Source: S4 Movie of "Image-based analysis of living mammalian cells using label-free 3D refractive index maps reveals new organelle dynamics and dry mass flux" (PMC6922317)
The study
The authors use holo-tomographic microscopy, a label-free method that maps refractive index in 3D in living cells, and develop image-analysis procedures to measure organelles and whole cells over time.

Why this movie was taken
It belongs to the part on whole-cell volume and dry mass over the cell cycle. It shows no raw image, only the computed segmentation and tracking masks of unlabelled, untreated mouse embryonic stem cells (mESCs) grown on vitronectin-coated glass; the matching refractive index film is S1 Movie. Volumes were projected to 2D by maximum intensity and cell outlines detected and tracked in CellProfiler 3. Black is background; green (1) and blue (2) mark the lineage of each starting cell. Internal structures are not shown. Single panel. Length 10 h; the caption gives 4 images per min (about 15 s per frame), though the main text gives 2 volumes per min. No clock or scale bar; many frames are duplicates.

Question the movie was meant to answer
Can whole mESCs be outlined, separated and followed over time from refractive index maps, and how do their shape and area change?

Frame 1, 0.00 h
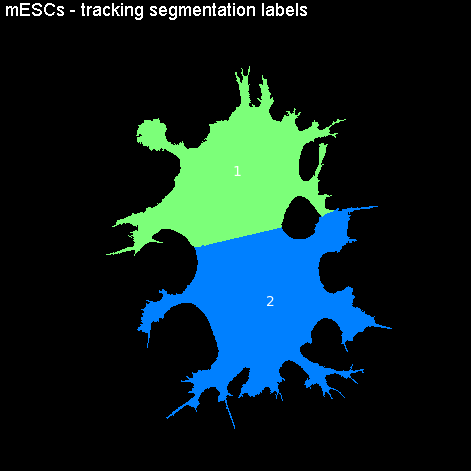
Two mouse embryonic stem cells sit side by side on vitronectin, flattened and firmly attached, in a shape typical of interphase rather than the rounded form of mitosis. On this matrix, stem cells are known to grip through αv integrins, which link to actin. Polymerising actin pushes the edge outward, while myosin tension pulls it back between anchor points. Both cells fit that balance: their broad bodies send out branched arms tipped with fine spikes, probably filopodia or retraction fibres, and smooth inward arcs span the gaps between arms, as expected of an edge under tension between adhesions. Cell 1 also carries a rounded lobe on a narrow stalk, either a small spread pad or a bleb; an outline alone cannot say which.

The cells share a broad border, but the matching refractive index film shows a thin, nearly straight cleft along much of it. They are therefore apposed rather than sealed by a continuous E-cadherin junction, and the mask simply fills the cleft and divides it with a line.

Refractive index rises with dry mass concentration, so whole cells can be outlined without dyes. The experiment asks whether each cell and its descendants can be followed as they spread, retract and perhaps divide; mESCs commonly cycle in roughly half a day. These masks report projected area and shape, not thickness, mass or nuclear state.

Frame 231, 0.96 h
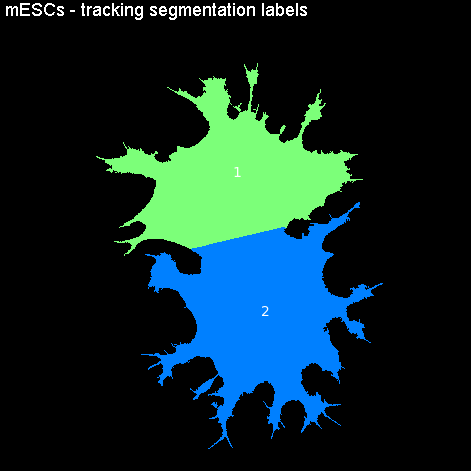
Both stem cells keep remodelling their edges without travelling: arms appear, branch and withdraw within about ten minutes, while the cell bodies and the border between them stay nearly in place. Arms reach out on most free sides, so pulling forces probably roughly cancel and neither cell gains a lasting front. Actin polymerisation probably extends each arm, and myosin contraction pulls it back when its integrin adhesions fail to mature.

Beneath this turnover both cells slowly spread, each gaining about a sixth in projected area. Late in the interval, cell 2 fills much of the deep arc on its outer flank, and cell 1 turns a flank of separate arms and gaps into a continuous sheet, narrowing the gap beside the border. Branched actin, driven by Rac and Arp2/3, could fill such gaps between anchored arms; projected area alone cannot show growth in mass.

The refractive index film shows the border as a narrow open cleft for most of this hour, so the cells lie close without visibly sealing a junction. Cell 1's stalked lobe gives way to a spiky arm at the same site, favouring an adherent pad over a bleb. Neither cell rounds up or divides, consistent with continued interphase.

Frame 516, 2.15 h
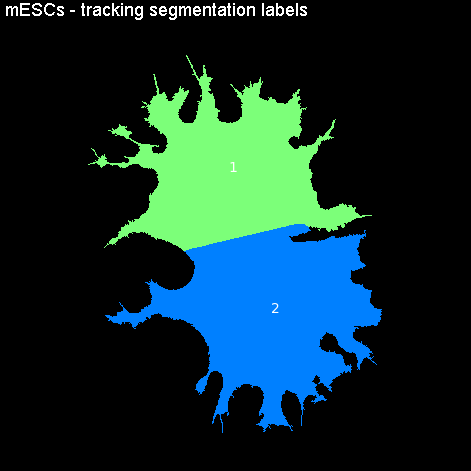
Both stem cells stay in interphase-like spread shapes and keep testing the vitronectin around them, but no protrusion becomes a lasting front. Cell 1 loses the broad sheet beside the border within about twelve minutes, leaving a narrow arm and a deep arc. The speed suggests that myosin pulled the edge back before its adhesions matured. Even so, the whole cell keeps gaining ground: both cells end about a tenth larger in projected area, so single sheets come and go on top of slow net spreading.

Cell 2 shows the opposite swing at the end: between 1.95 and 2.15 h, its separate arms beside the border merge into a nearly continuous sheet, while the opposite flank keeps one long arm between two smooth arcs. Branched actin probably fills the sheet; the arcs suggest contractile edges hung between anchors. The cell's centre shifts only slightly that way.

At the end of the border, arms from both cells repeatedly approach each other, finally leaving only a slit. In the refractive index film this slit continues inward as a narrow cleft along almost the whole border. The cells thus face each other without a visible sealed junction, and close spacing rather than firm cadherin adhesion best describes the pair.

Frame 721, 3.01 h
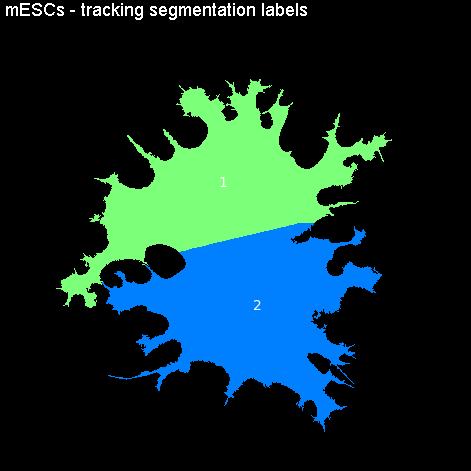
Cell 2's broad outer sheet also proves temporary: it splits into arms by 2.29 h and leaves a deep bay by 2.43 h, probably because myosin pulled in membrane between the few adhesions that held. On its opposite flank, the long arc survives until about 2.72 h. New lobes and arms then fill it within about ten minutes, and the cell's centre shifts modestly that way. Rac-driven branched actin may have moved to that side, but one switch does not establish a lasting polarity.

Cell 1 fills its flank above the border by 2.43 h, loses the sheet to arms and bays, then refills it by 3.01 h, a protrusion–retraction cycle of roughly half an hour.

Between these flanks, a thin process from cell 2 spans the gap by 2.29 h. The link is later lost, but by 3.01 h facing arms meet again and enclose small openings. Cadherins could stabilise such touches, though projection may hide simple overlap. The main border beside them remains a narrow open cleft in the refractive index film. Neither cell rounds up, so both still look interphase.

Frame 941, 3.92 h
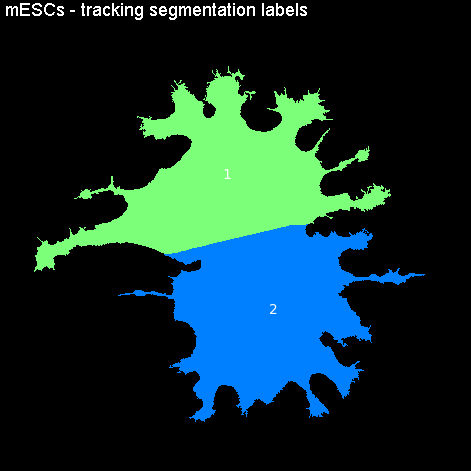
The stem cells are still in interphase-like spread shapes, but cell 1 now holds one arm longer than most. By 3.31 h its flank above the border has pulled in, leaving a long process ending in a branched tip. That process persists to 3.92 h while neighbouring arms come and go, and it swings away from cell 2. Integrin adhesions near its tip have probably matured enough to resist myosin tension; the cell body has not yet followed it, so the arm works as an anchor rather than as the front of a migrating cell.

The facing touches at one end of the border break by 3.31 h. Another thin link, at the opposite end, appears at 3.47 h and is gone by 3.62 h. If cadherins engaged there, they did not hold. Between these ends the outlines stay joined along a line, but the refractive index film shows an open cleft there, so no junction can be seen holding the pair.

Cell 2's flank on the long-arm side retracts sharply between 3.77 and 3.92 h, leaving a thin, beaded process, probably a retraction fibre. Its centre shifts back toward the opposite side, further evidence against lasting polarity.

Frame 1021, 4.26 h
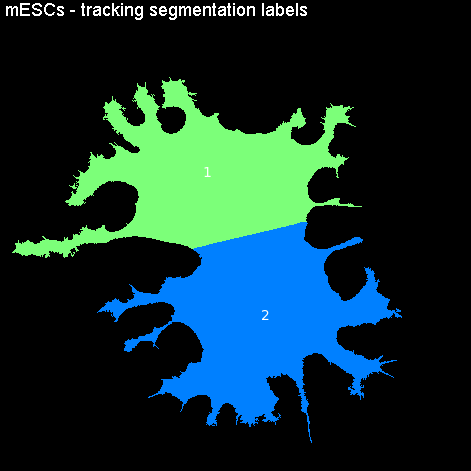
Cell 1 now shows a modest directional bias: it protrudes toward its long arm while drawing in its opposite flank. From 3.98 h the bay above that arm fills with lobes and spiky arms, and the far-side processes shorten to stubs and a thin strand. The cell's centre shifts the same way, so the arm is no longer only an anchor. It also lengthens slightly, probably helped by adhesions that hold while Rac-driven actin fills the neighbouring edge. Earlier reversals argue against calling this migration.

Cell 2 pushes arms back into its retracted flank by 3.98 h. One reaches toward cell 1's long arm, and a thread links the cells at 4.20 h but is lost by 4.26 h. At the border's other end, facing arms also touch and part.

The border drawn between the cells shortens by about a fifth, mainly from the long-arm end. In the refractive index film it is an open cleft that widens slightly over the same minutes, so the facing edges are drawing apart, probably as contractile arcs pull them in, rather than a junction being eaten away. Both cells remain spread, consistent with interphase.

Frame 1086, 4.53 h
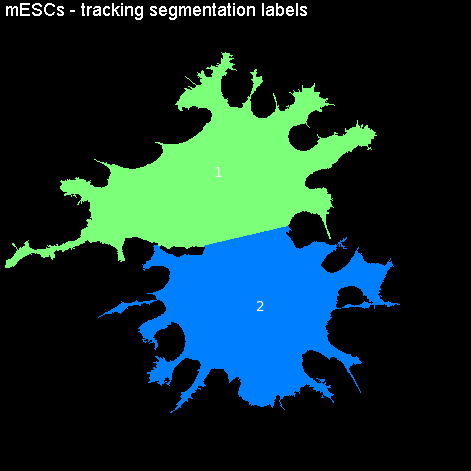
Cell 1 loses the directional bias I described: new protrusions on its outer and opposite flanks outweigh advance at the long arm, so its centre shifts away from that arm until 4.48 h, then partly returns. Arms on the shoulder above the long arm collapse to thin strands by 4.35 h, leaving smooth arcs, while the neighbouring arc fills with new arms by 4.39 h. Rac-driven protrusion has probably switched sites as myosin pulls in the old one. A broad sheet on the opposite flank at 4.48 h splits into arms within minutes. Even so, the cell body fills in around the long arm's base as the arm thins, so its anchorage still guides local spreading. Cell 1 is now over a third larger in projected area than in the first half hour, so these reversals have not stopped slow net spreading.

Cell 2 refills its long-arm-side flank and extends a process that briefly touches cell 1 at 4.39 h, then separates, leaving a narrow slit. The border drawn between the cells shortens by about another fifth, mostly by 4.35 h. The refractive index film shows an open cleft along it, so the remaining length reflects proximity, not cadherins retaining a junction. Neither cell rounds up.

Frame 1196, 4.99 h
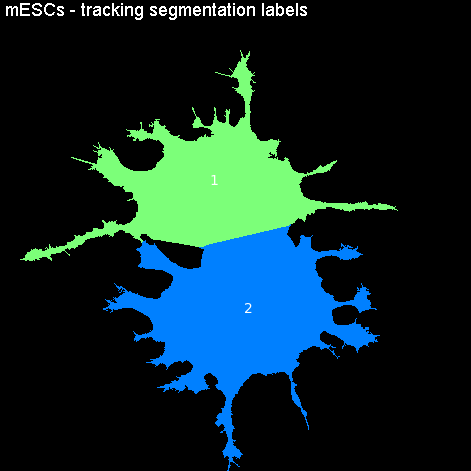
Cell 1 is drawing in its body while its longest processes stay attached, so contraction now outweighs protrusion around most of its free edge. Its projected area falls by roughly a quarter, gradually from 4.6 h and then sharply after 4.95 h. The edge at the long arm's base withdraws much farther than the tip, so this anchorage no longer guides local spreading. Opposite, a short lobe extends by 4.76 h, then thins into a long strand. Probably myosin pulls in the cortex while integrin adhesions hold the tips.

This could be an early step toward mitotic rounding, but earlier retractions reversed and the cell is still spread; projected area alone cannot show lost volume or mass.

Cell 2 splits its outer sheet into arms by 4.68 h, leaving two long processes beside a deep bay; one extends to the field edge, so it is more than a retraction remnant. The border between the cells keeps its drawn length, but that is the mask bridging a gap: in the refractive index film the cleft there widens to more than twice its early width. Cell 1 thus pulls its flank away from cell 2, with no sign of cadherin adhesion resisting.

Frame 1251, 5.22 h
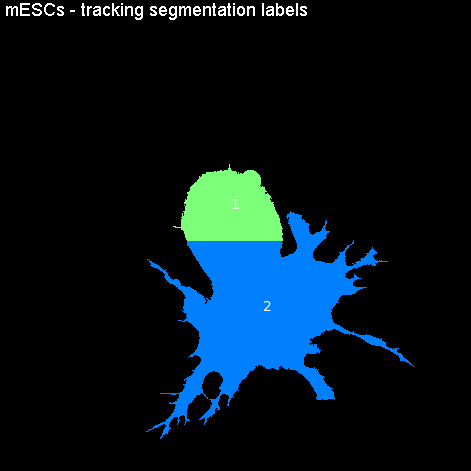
Cell 1 is rounding up to enter mitosis, and its earlier retraction looks like the start. Its arms thin to strands by 5.03 h and are gone by 5.10 h, leaving a compact, smooth-edged body. Unlike earlier local cycles, this retraction runs around the whole free edge and does not reverse. In the refractive index film its nuclear outline fades at about 5.07 h, which supports mitotic entry over detachment or death. In other cells, CDK1–cyclin B1 triggers kindlin loss and integrin adhesions come apart (PMC9106588), while Ect2 and RhoA stiffen the actomyosin cortex (PMC3763371).

Rounding also brings the two cells together. A slit opens along much of the old border at about 5.03–5.06 h, then closes within minutes as cell 1's body presses against cell 2. Mitotic cells elsewhere are known to strengthen adhesion to neighbours (PMC10104879); here thickening alone could also close the gap. From 5.14 h the flat boundary cuts through cell 1's ovoid body and assigns part to cell 2, exaggerating cell 1's area loss. The small lobe at 5.22 h has no counterpart in the refractive index film, so it is not a bleb.

Cell 2 remains spread. It draws in the flank below cell 1's former long arm and extends a process alongside cell 1 on the opposite side, into freed space.

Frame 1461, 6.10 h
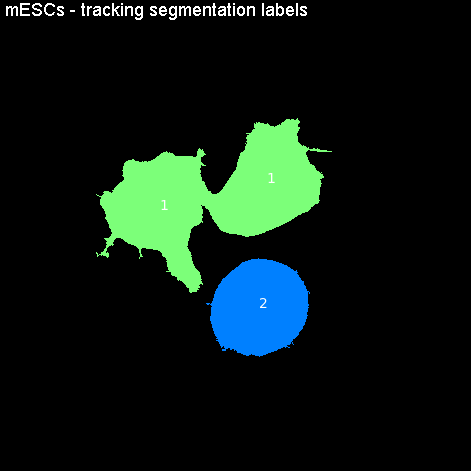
Cell 1 completes mitosis, which confirms that its earlier retraction was mitotic rounding. It stays rounded until about 5.83 h, when a tense actomyosin cortex normally gives the spindle room. It then elongates at 5.85 h and pinches into two lobes by 5.88 h. Anaphase elongation and furrowing therefore take only about three minutes, probably driven by a RhoA-dependent myosin ring. About 45 minutes separate the loss of its nuclear outline, seen in the refractive index film, from this elongation. The daughters separate roughly parallel to the border with cell 2, which may have helped orient the spindle.

Both daughters begin re-spreading within minutes, from about 5.91 h, as expected when CDK1 activity falls and integrin adhesions rebuild. By 6.10 h they have lobes and arms, yet remain linked by a thin strand, probably the intercellular bridge, since it persists from the furrow. Their larger combined area reflects flattening, not growth.

Cell 2 loses every arm between 5.22 and 5.37 h and stays round but undivided. Its nuclear outline disappears at about 5.30 h in the refractive index film, so it is in mitosis too, having entered roughly a quarter of an hour after cell 1. Such near-synchrony would fit sister cells. Its contact with cell 1 narrows as both round, survives to about 6.08 h on one daughter, and opens by 6.10 h as the daughters spread away.

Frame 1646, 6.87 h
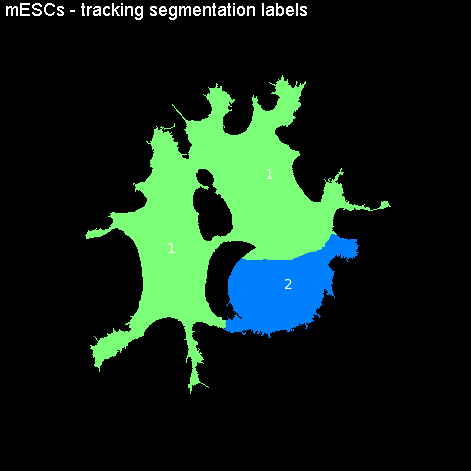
Cell 1's daughters complete their return to interphase-like spread shapes, rebuilding adhesions and protrusions within about half an hour of division. By 6.35 h they send out branched arms in several directions, and smooth arcs later span the gaps, probably as integrins reattach, Rac-driven actin extends the edge and myosin tightens it.

Their narrow link widens into a broad join by 6.35 h, as expected if E-cadherin contacts form, though overlap would look the same. Openings inside it close and reopen, and a large one at 6.87 h shows that the join remains changeable. The daughter nearer cell 2 also spreads back against it by 6.48 h.

Cell 2 entered mitosis almost together with cell 1 but has not left it: it is still round and undivided at 6.87 h, more than one and a half hours after rounding and about twice cell 1's rounded time. A mitotic delay is likely. In the refractive index film its chromosomes form a radial rosette for much of this time, as if the spindle were seen end-on, so it may stand upright on the glass. Its ragged outline and lobes at 6.87 h are not re-spreading: the same film shows a smooth sphere, with the neighbouring daughter's lamella and arms wrongly assigned to it.

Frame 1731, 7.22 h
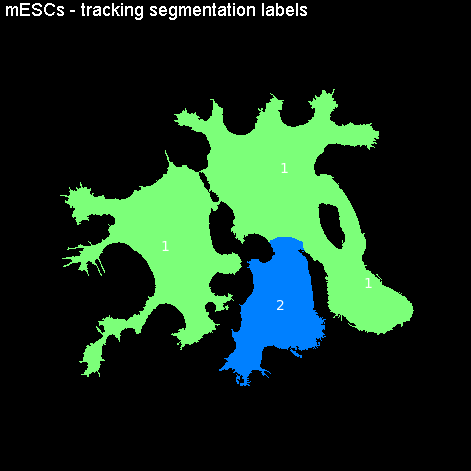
Cell 2 leaves its long mitosis and divides, but probably along the viewing axis, which is why the masks show no clean furrow. In the refractive index film its round outline shrinks by about 40% from 6.97 to 7.07 h, as if one daughter were lifted above the imaged volume; the end-on chromosome rosette seen earlier fits an upright spindle. At 7.09–7.13 h a fast, blurred object appears beside it, giving the ragged fringe on cell 1's upper daughter. By 7.15 h this has settled as a smooth-edged third body, labelled lineage 1. It is most likely cell 2's other daughter, mislabelled by tracking, since cell 1's daughters are already spread and no other cell is in the field; a cell dropping in from the medium is not strictly excluded. Cell 2 thus took about 1.7 h from losing its nuclear outline to dividing, roughly twice cell 1's time.

The third body arrives with a chain of dense beads on its flank, probably cytoplasm pinched off during this disorderly separation. The masks draw it as an arm of cell 1's upper daughter.

The remaining cell 2 body pushes out a lobe at 7.08 h and arms by 7.22 h, as integrin adhesions rebuild. Cell 1's daughters keep cycling protrusions while their shared join shrinks and is broken by slits.

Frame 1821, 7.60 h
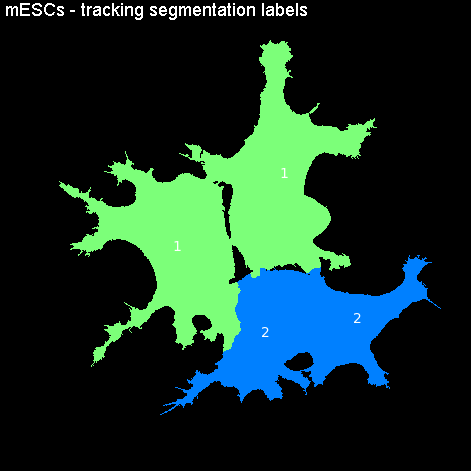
Cell 2's progeny are now re-spreading as two daughters, which strengthens my reading that the third body was one of them. It joins the cell 2 body along a broad boundary by 7.29 h, trades its smooth rounded end for branched arms by 7.35 h, and flattens shortly after its neighbour. Both are probably rebuilding integrin adhesions and Rac-driven protrusions after mitotic exit. The tracker assigns both to lineage 2 by 7.50 h; this agrees with a division but is not independent proof of one. Their wide join could be an early cadherin contact or simple overlap.

The chain of dense beads that came with the third body breaks from it at about 7.35 h and settles onto the flank of cell 1's upper daughter, where it forms the rounded lobes seen there. The refractive index film shows no nucleus in them, so they are probably cell fragments adhering to a neighbour rather than that daughter's own retracted process. The upper daughter itself replaces several short outer arms with one dominant arm by 7.41 h; its body barely follows, so this is not yet migration.

Its sister broadens against cell 2's progeny. Their outlines meet along a long line by 7.60 h, but a thin cleft already divides much of it, as it does the sisters' own border. The four cells now form a compact cluster, as mESCs commonly do.

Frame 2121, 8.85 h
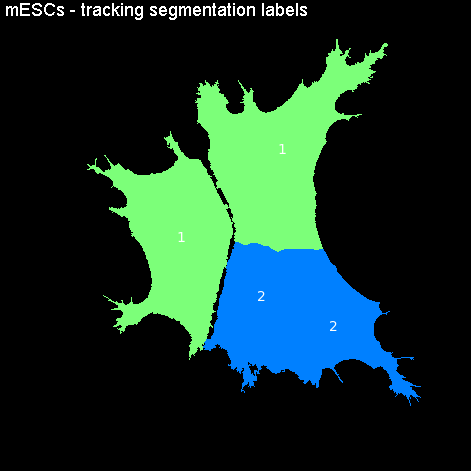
The upper daughter of cell 1 and cell 2's progeny are becoming closely joined, while the other daughter of cell 1 stays separate. The slits between the upper daughter and cell 2's progeny close by 8.23 h, and the refractive index film also shows no continuous cleft there, only a small gap near the free edge. As the upper daughter's outer arm thins to a strand at 8.43 h and disappears, one smooth arc comes to span both cells and the dense fragment wedged at their junction. E-cadherin probably links their actomyosin cortices so that tension passes across the junction, though a smooth outline is not a force measurement.

The masks join cell 2's progeny to the other daughter at first, but the same film shows a cleft between them by 7.68 h; from 8.02 h the masks resolve slits there too, and these separate most of the border by 8.85 h. The sisters' own border narrows around 8.43 h, then reopens. The upper daughter and cell 2's progeny shift modestly toward the upper daughter's far arm while the third cell hardly moves.

Arms become fewer, from about fifteen at the start of the interval to ten or twelve, and all cells remain spread, consistent with interphase.

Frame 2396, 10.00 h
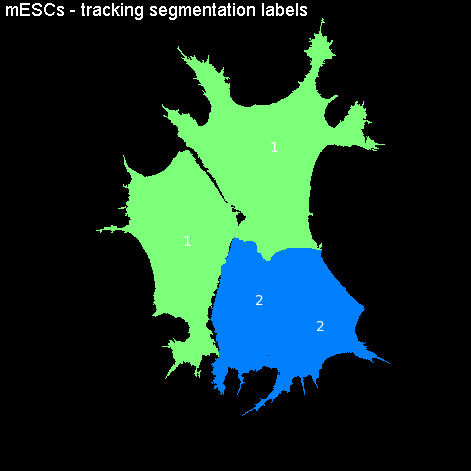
The four cells end the movie as a stable interphase cluster: edges keep turning over while the bodies barely move. The upper daughter of cell 1 puts out a row of short arms by 9.04 h. Its far arm thins by 9.24 h and gives way to others. By 9.81 h a deep smooth arc spans the free end between long arms, probably actomyosin drawing in membrane between surviving integrin adhesions.

The arc shared with cell 2's progeny survives the whole interval, supporting mechanical coupling, probably through E-cadherin. The sisters do not clearly join in the same way. From 9.43 h their slit breaks up in the masks, but the refractive index film still shows a narrow cleft along most of their border and an opening at the three-cell meeting point. The cleft has thinned below what the outlines resolve, or only patches touch. A slit, also narrowing, still parts the other daughter from cell 2's progeny.

Cell 2's progeny retract their outer corner and extend thin arms below. Their mutual border is hidden by the shared label, but the same film shows two nuclei in this territory, as expected of two daughters. No cell rounds up again.

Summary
The mouse stem cells balance actin-driven protrusion and integrin anchorage against myosin contraction, mechanisms known from other work and not imaged here. Until about 4.5 h, two spread cells extend and withdraw arms, often within minutes, without lasting polarity, while slowly spreading: cell 1 gains over a third and cell 2 about a quarter in projected area. They lie close but mostly unsealed; the matching refractive index film shows a cleft between them that widens toward 5 h. Cell 1 then draws in its body, loses its arms by 5.10 h, presses against cell 2 as it rounds, elongates at 5.85 h and is two daughters by 5.88 h. They re-spread within about half an hour.

Cell 2 enters mitosis about a quarter of an hour after cell 1 and rounds by 5.37 h, but divides only at about 7.0–7.15 h, probably along the viewing axis. One daughter drops beside the other with a chain of dense fragments, which stick to cell 1's upper daughter. Both cell 2 daughters flatten by about 8 h. The four cells then form a spread cluster with fewer arms. Smooth arcs span their free edges, and one crosses a cell junction, suggesting tension shared through cadherins.

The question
Partly. The maps capture whole-cell outlines, including fine processes, and follow shape through spreading (0.00–4.53 h), rounding (4.99–5.83 h), division (5.85–5.88 h) and re-spreading (5.91–7.60 h). Projected area rises slowly before mitosis, falls as cells round and rises as daughters flatten. The mitotic changes reflect shape rather than growth; the slow early rise could be spreading, growth or both, and the masks cannot separate them. Four daughters together cover about as much glass as the two mothers did at their widest.

Separation is weaker. The straight boundary at 0.00–4.99 h bridges a real cleft, and it cuts through rounded cell 1 from 5.14 h. Around 6.87 h, parts of a neighbour are given to round cell 2. From 7.15 h, cell 2's probable daughter carries lineage 1 until it is reassigned by 7.50 h, and shed fragments are drawn as part of cell 1's daughter. At 10.00 h, the shared label hides the border between cell 2's daughters. Volume and dry mass cannot be read from these masks.

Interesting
1. Cell 2 takes about 1.7 h from losing its nuclear outline to dividing, roughly twice cell 1's 45 minutes, although both entered mitosis nearly together. Its chromosomes look end-on and its daughters separate out of plane, so an upright or mobile spindle may go with the delay. In mouse stem cell colonies, unequal E-cadherin contacts accompany mobile spindles and asymmetric divisions (PMC8349555). Light stress is another possibility. Confidence is high for the delay and low for its cause. Chromosome and Mad2 reporters in 3D, with varied light dose, would test this.

2. The first pair shows an open cleft through interphase that closes within minutes as cell 1 rounds, and cell 1's upper daughter later joins cell 2's progeny while a cleft divides it from its own sister. Adhesion may therefore depend more on cell-cycle stage and local geometry than on kinship. Confidence is high for the clefts and low for the adhesion mechanism, because projection can mimic contact. E-cadherin imaging and laser cutting of the arc would test coupling.

3. Arms point in many directions and turn over rapidly before division, about sixteen for two cells, then fall to ten or twelve for four cells. Contact may restrain protrusion, or early G1 cells may protrude less. Confidence is high for the change and low for the cause, with only two lineages. Rac reporters and cell-cycle reporters in isolated and touching cells could separate these explanations.

